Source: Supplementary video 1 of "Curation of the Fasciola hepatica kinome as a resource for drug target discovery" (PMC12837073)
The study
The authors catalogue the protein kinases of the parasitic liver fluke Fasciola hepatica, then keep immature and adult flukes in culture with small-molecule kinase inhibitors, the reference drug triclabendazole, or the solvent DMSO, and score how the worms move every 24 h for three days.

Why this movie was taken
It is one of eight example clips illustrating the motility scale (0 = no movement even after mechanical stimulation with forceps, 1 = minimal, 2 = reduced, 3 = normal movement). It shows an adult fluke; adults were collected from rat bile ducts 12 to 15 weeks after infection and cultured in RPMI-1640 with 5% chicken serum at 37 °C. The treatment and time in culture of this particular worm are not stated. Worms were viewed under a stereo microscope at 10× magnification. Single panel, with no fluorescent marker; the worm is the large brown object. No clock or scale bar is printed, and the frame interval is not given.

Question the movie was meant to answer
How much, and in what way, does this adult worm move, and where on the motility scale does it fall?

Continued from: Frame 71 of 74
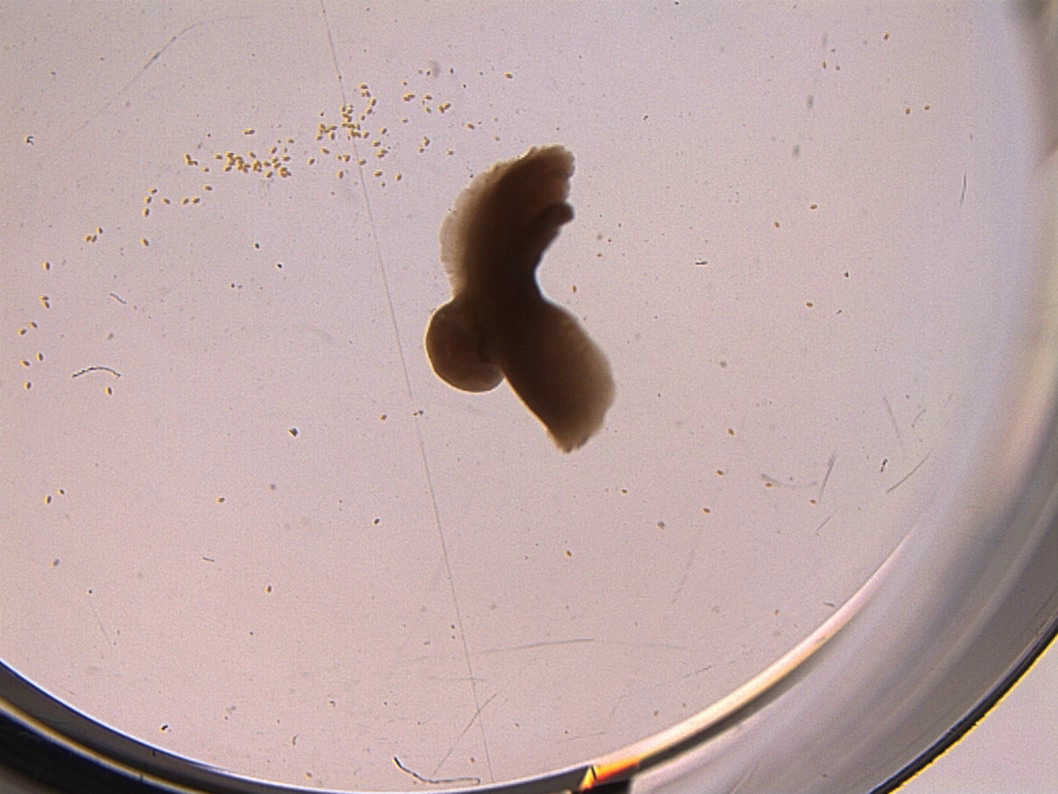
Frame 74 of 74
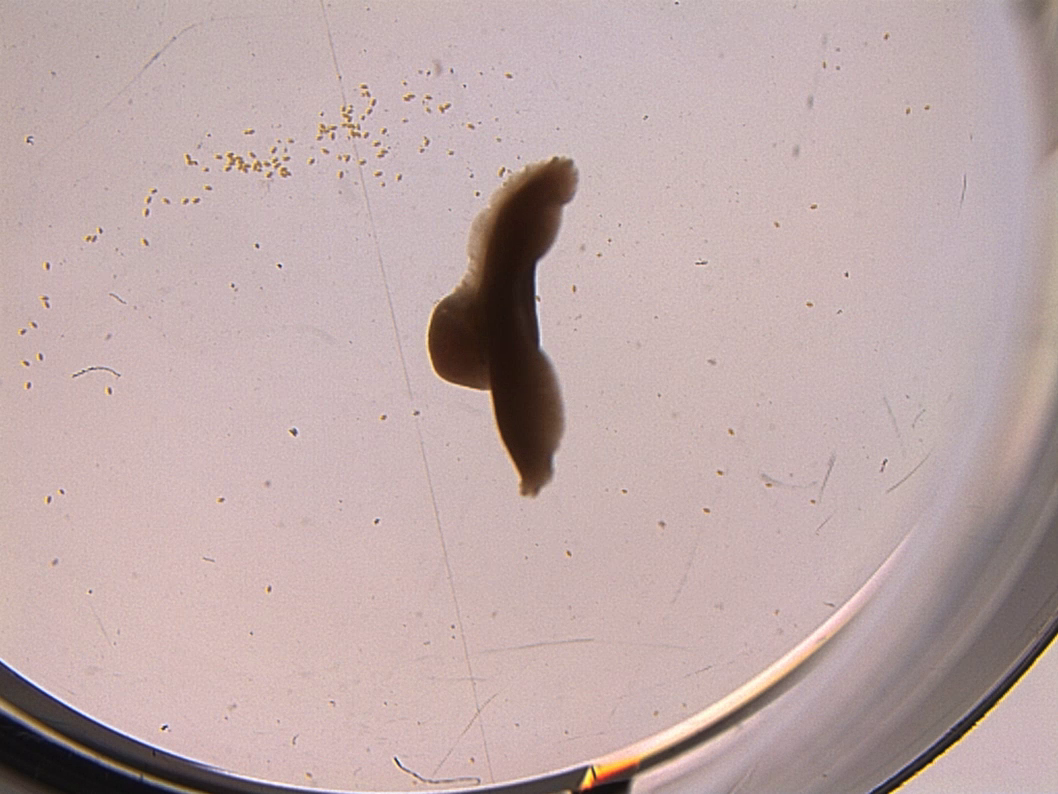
The fluke finishes withdrawing its hind body, then narrows and straightens the band across its front into an almost rod-like blade. The tail knob disappears first. The far lobe then swings toward the cone's side and tapers to a frilled tip, while the egg-side lobe slims and uncovers eggs; narrowing is strongest in the last step. Transverse muscle could squeeze the band longer, but the dark ridge along its rear edge suggests inrolling or a folded hind body, and tilting would also make it look thinner. The pale flange along the egg-side front edge persists beside the cone while the band behind it darkens, as in the earlier gathering, so the fluke repeats that posture.

The cone squares off but its outer edge stays put, again fitting anchorage, still unproven. Throughout the clip, the worm has reshaped itself repeatedly without visible prodding, through varied and reversible movements. Its outline typically changes by more than a tenth from one frame to the next, and this never lapses into lasting stillness. That fits a score of 3 despite little net travel. Without a time scale its speed cannot be given, but output this large and continuous is hard to call reduced.

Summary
An adult fluke moves by setting circular, longitudinal, diagonal and dorsoventral muscle against its fluid-filled parenchyma, coordinated by ganglia and nerve cords. No clock is given, so times are frame numbers. From frames 1 to 15 the fluke drew in its narrow hind end and advanced its presumed cephalic cone, fastest at frames 6–8. By frame 26 it had turned its body around the cone, and from then on it reshaped almost in place. At frame 28 it bunched strongly, losing more than a third of its visible area. It then spread its shoulders while narrowing its hind body into a hook (frames 32–36) and unrolled that hook into a leaf by frame 40. Horned contraction followed by shoulder opening and hooking recurred around frames 46–49 and 59–68, so the cycle repeats about every 16 frames. The body gathered into a dark band by frame 54 and again at 71–74. Muscle contraction and relaxation, margin rolling and whole-body folding probably combined, but a two-dimensional view cannot fully separate them. Head, tail, shoulder and sucker identities remain inferences.

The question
The movie shows normal motility, score 3. The fluke moves substantially throughout, bending, rolling, contracting and reopening different regions independently, with no forceps in view. Its outline changes by about 19% per frame on average. In the paper's own adult clips captioned score 2, 1 and 0, the same measure gives about 0.3%, 0.1% and 0.05%, so this worm is far outside the reduced range. Those clips also lack a stated frame interval, but it would have to differ enormously to explain the gap, and the captions leave score 3 as the one adult grade without another example. Little travel after frame 26 does not lower the score, because shape change is the fluke's main motor output here. Absolute speed cannot be given, prodding before the clip cannot be excluded, and drug effects cannot be inferred.

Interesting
1. The cephalic bulb stays nearly fixed from about frame 16 to 74 while the rest sweeps around it; from frame 26 its outer edge wanders by only about 5% of the bulb's width. A round dark disc inside the bulb, just in front of the presumed uterine loops (clearest at frames 16–24, 35–39 and 67–70), matches the position of a disc in the other adult clips and is probably the ventral sucker. It may anchor the worm and give the muscles a pivot; the oral sucker is an alternative. Fixed position: high confidence; disc as ventral sucker: moderate; attachment: moderate to low. Imaging from below, or comparing adhesive with non-stick dishes, would test it.

2. Shoulder opening with hind-body hooking follows a horned posture three times, about 16 frames apart, and body outlines are most alike at that spacing. In each cycle the widest part appears just behind the cone and moves tailward. In the first it goes from about 1.2 to 3 bulb-widths behind the bulb's centre (frames 29–43); in the later two the body gathers into a band before the widening has gone as far. This resembles a backward-running wave of relaxation and contraction in an anchored animal, perhaps crawling without progress. It could reflect a neural motor programme, or simply mechanical constraints on a folded sheet. Recurrence: fairly high confidence; wave: moderate, as overlap hides tissue; neural origin: low. Long timed recordings with surface markers, comparing intact worms with worms whose ganglia are removed, could distinguish these.

3. The margins roll into spikes or tubes and reopen as thin flanges (frames 23–25, 36–40, 46–49). Local rim muscle may control them separately from the trunk. Reversible rolling: fairly high confidence; separate control: low. Side-view imaging, muscle-fibre staining and local application of neurotransmitters would test this.

